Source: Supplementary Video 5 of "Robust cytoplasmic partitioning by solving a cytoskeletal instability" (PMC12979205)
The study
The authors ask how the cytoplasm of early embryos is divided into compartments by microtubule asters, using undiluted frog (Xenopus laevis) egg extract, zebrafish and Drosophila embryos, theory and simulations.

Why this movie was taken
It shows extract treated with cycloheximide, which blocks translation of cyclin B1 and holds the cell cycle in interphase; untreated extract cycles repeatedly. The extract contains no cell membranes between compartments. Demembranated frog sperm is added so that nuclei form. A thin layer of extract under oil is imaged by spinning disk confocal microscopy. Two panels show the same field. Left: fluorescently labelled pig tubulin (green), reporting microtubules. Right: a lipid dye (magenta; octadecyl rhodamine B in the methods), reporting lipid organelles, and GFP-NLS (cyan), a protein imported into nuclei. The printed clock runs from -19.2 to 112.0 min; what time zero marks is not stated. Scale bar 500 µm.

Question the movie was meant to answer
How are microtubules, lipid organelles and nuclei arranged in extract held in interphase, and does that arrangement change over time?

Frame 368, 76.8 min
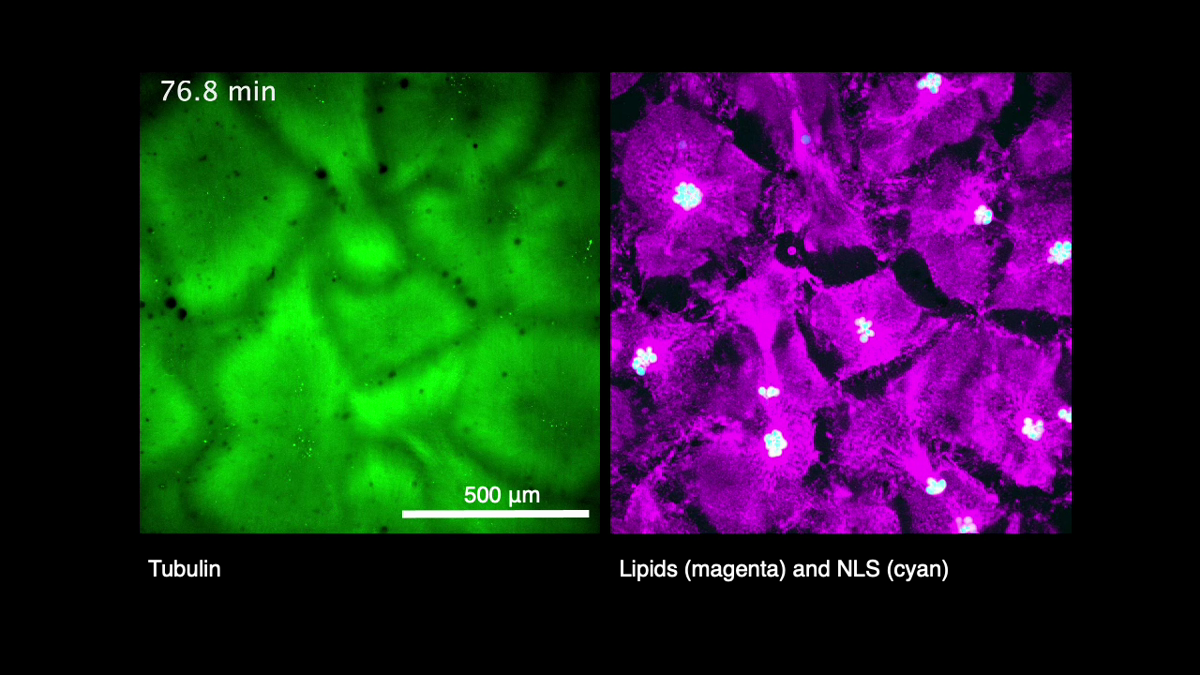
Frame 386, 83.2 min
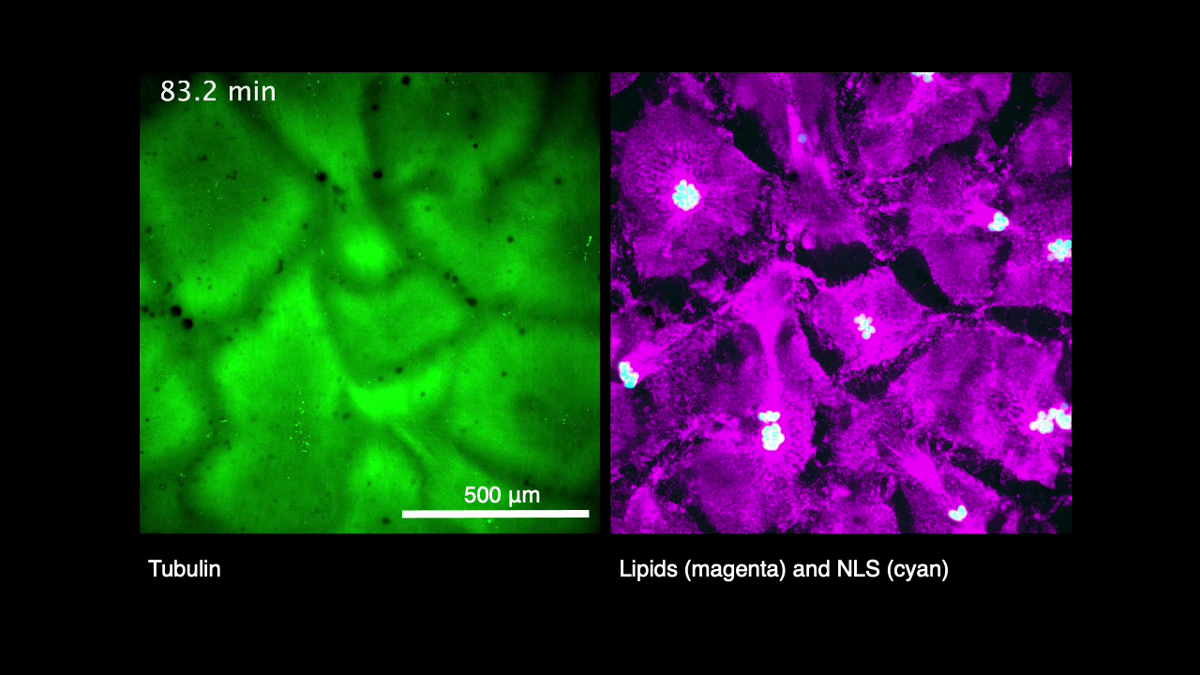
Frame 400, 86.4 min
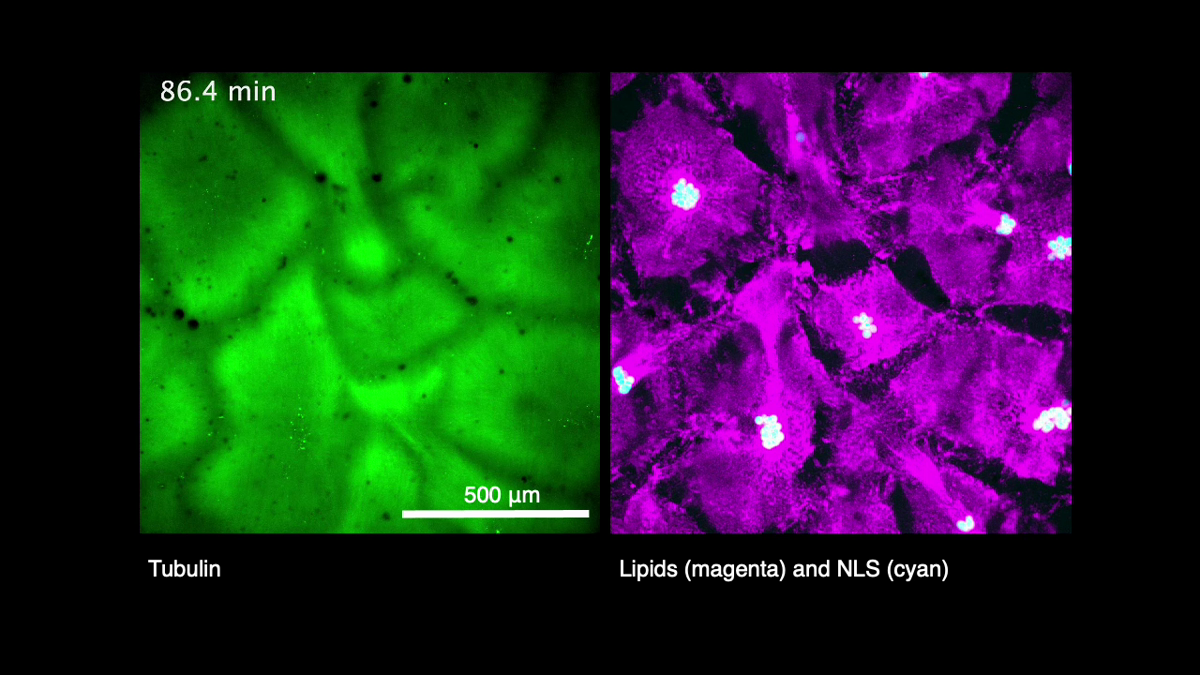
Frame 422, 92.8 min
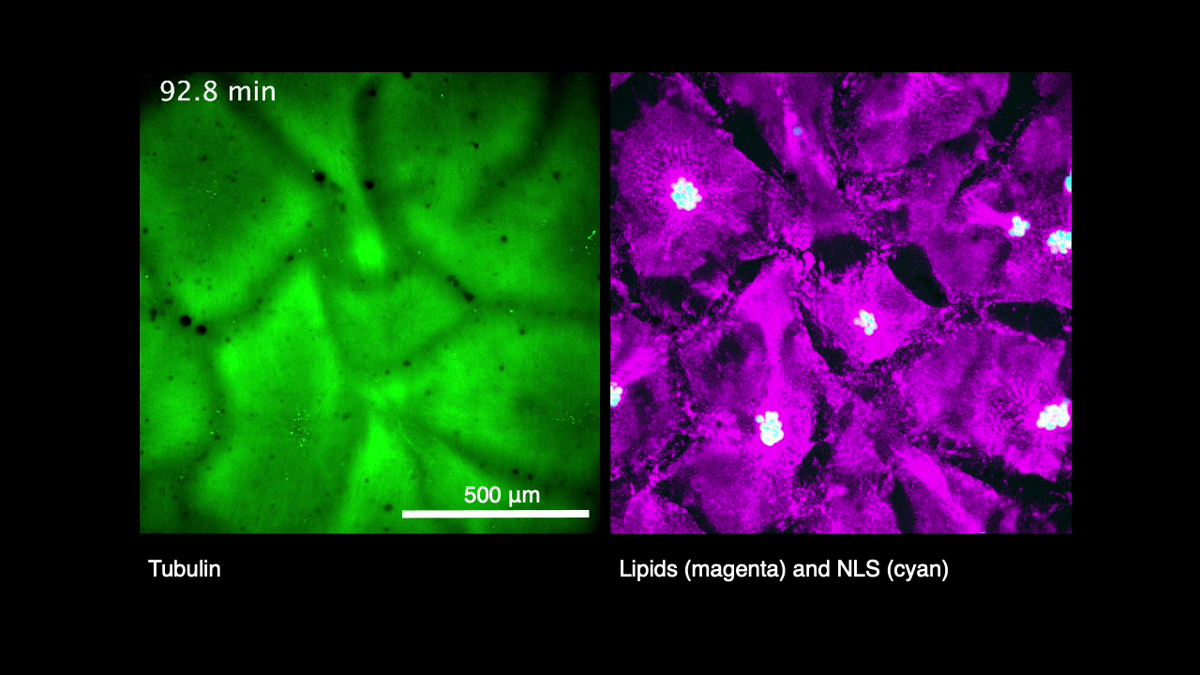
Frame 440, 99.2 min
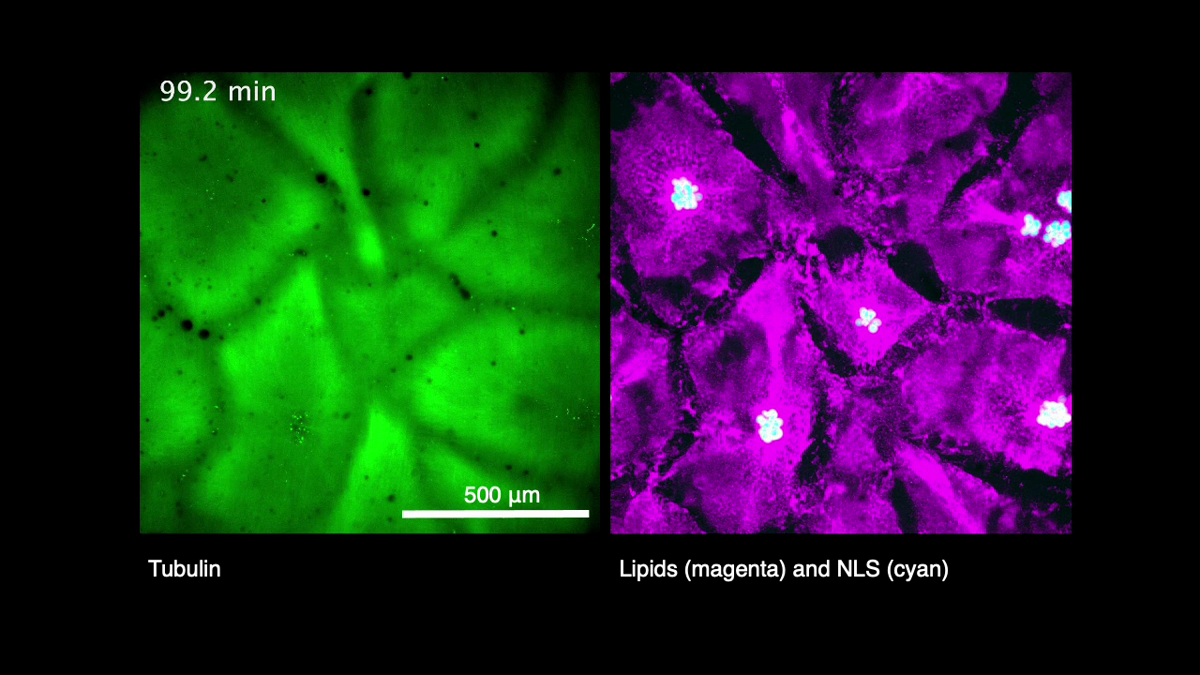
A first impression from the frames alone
Adjacent lipid-poor pockets have opposite tubulin content and opposite fates. Seen: the pocket above the central domain overlaps one of the brightest tubulin patches, while the neighbouring bean-shaped pocket lies near a tubulin-poor seam. The tubulin-rich pocket is invaded by organelles as its tubulin fades (about 99-112 min). The tubulin-poor pocket keeps a smooth outline to the end. Inference: organelle exclusion has at least two forms here. One is a true microtubule border. The other may be a dense microtubule region whose organelles have all been exported toward a distant minus-end centre. A border called from lipids alone would mix the two.

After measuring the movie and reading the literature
One organelle-free gap was full of microtubules
In one field of frog egg extract held in interphase, one of seven microtubule-rich organelle-free gaps was emptied of organelles while its microtubules stayed dense and refilled as they faded, so a gap seen in the lipid channel alone is not always a seam between microtubule asters.

What cannot be settled here: this movie has no plus-end marker, no single-organelle tracks and no depth. The one test of order that could be run, whether tubulin falls before organelles return, was undecided.

In arrested extract asters invade each other and compartments coarsen. A dark line in the lipid channel is usually read as the seam between asters. The first reader saw two neighbouring gaps, one bright and one dim in tubulin, with different fates. For this pair the pixels agree. Panels align to about one pixel and one time point. The upper pocket reached 17,093 µm2 at 73.6 min, then shrank onto a bright tubulin patch (96th percentile at 92.8 min) and nearly closed. The bean kept about 12,000-14,000 µm2; its tubulin is at the field median, low only against its surroundings.

The pocket was emptied, not left empty. At one place lipid fell from 188 to 14 while tubulin stayed at 236-245. Above the pocket lipid texture moved up at 0.9-2.1 µm/min while tubulin texture stood still, and the method recovered known shifts in both channels. Organelles therefore moved relative to the microtubule image. That they rode dynein toward minus ends is inference.

The refill is less clear. Lipid return and tubulin loss overlap within one or two frames, in either order. Below the pocket tubulin also moves up, at about 60-75% of lipid speed, so displacement of the whole domain contributes.

The full story belongs to 1 of 7 tubulin-rich gaps. In 5 of 7, tubulin rose as lipid left, which fits the paper's account of microtubules invading before organelles relocate. Two of 7 refilled by at least half with over 10% tubulin loss; two stayed empty. A rule linking tubulin to gap fate appears under some thresholds and start times and vanishes under others.

Across the field, tubulin-rich gap area rose from 0% at 6.4 min to 40% at 83.2 min, indistinguishable from shifted masks, then fell to 10%. Without this pocket the 83.2 min value is 36%. The paper segments compartments from lipids, so this mismatch bears on its area measure; its effect there is untested.

The paper plots one event of lipid leaving a tubulin-high region (Video 6 slide 5), and PMC7759381 describes organelle depletion at aster peripheries. What remains new is one well-resolved pair and a field-wide count, from a single field.

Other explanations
1. Misregistered or unsynchronised panels: excluded to about 1 px and one time step.

2. Bulk flow. Clearing: evidence against, lipid moves while tubulin texture and a nearby inclusion do not. Refilling: substantial, since tubulin below moves up at roughly 60-75% of lipid speed. Sole cause of clearing 0.05; main cause of refilling 0.40.

3. Patch and gap at different depths. For: one displayed plane, blurred tubulin, no z data. Against: near-matching outlines and joint disappearance. Not excluded, 0.12.

4. Most tubulin-rich gaps are old seams entered by microtubules (aster invasion before organelle relocation, as the source says). For: tubulin rose in 5 of 7. Best account of the field-wide trend, 0.65; it does not fit this pocket.

5. Fate contrast is chance. Fixed-place survival: no relation (rho -0.06 to -0.26). Followed gaps at 76.8 min: 5 of 7 rich versus 0 of 7 others lost over half their area (Fisher p=0.021), but most threshold/start combinations are not significant and at threshold 45, 64.0 min it is 3 of 7 versus 3 of 8. Pixel refilling: 3 of 7 rich versus 2 of 8 others. Chance as the source of the fate rule: 0.60.

6. Dye or display effect of dense tubulin: same tubulin, lipid 188 then 14; 0.02.

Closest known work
Nearest: PMC12979205 (source, opened): same system; Video 6 slide 5 already plots organelles leaving a region where tubulin stays high. It does not compare neighbouring gaps, follow a refill, or measure the mismatch across the field.

PMC7759381 (opened, passages): dynein-dependent inward burst of organelles at the growing aster periphery, leaving organelles about 30% lower there; organelles can flow the other way along interaction zones. Same: microtubule-containing periphery loses organelles. Differs: partial depletion in growing asters, no coarsening, no near-empty pocket that refills.

Abstracts only: PMC12516129 (acentrosomal asters of atypical polarity), a caution on assuming polarity; PMC13640693 (global cytoplasmic flows), relevant to rival 2.

Left as new: one side-by-side pair with lipid moving relative to tubulin, and a field-wide count of how far lipid gaps depart from tubulin seams (one field).

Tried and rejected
Tubulin loss clearly leading lipid entry: not supported. Clearing by bulk flow: rejected by comparing tubulin and lipid flow with synthetic shifts as a positive control; limitation: tubulin texture is partly inclusions. Export from dense arrays as the general origin of tubulin-rich gaps: rejected, 1 of 7, with tubulin rising in 5 of 7. A fate rule from tubulin: depends on threshold, start time and measure. Mismatch due only to this pocket: rejected, 36% versus 40% at 83.2 min. Aurora B inhibitor slide as a replicate: registration only 0.06, no weight.

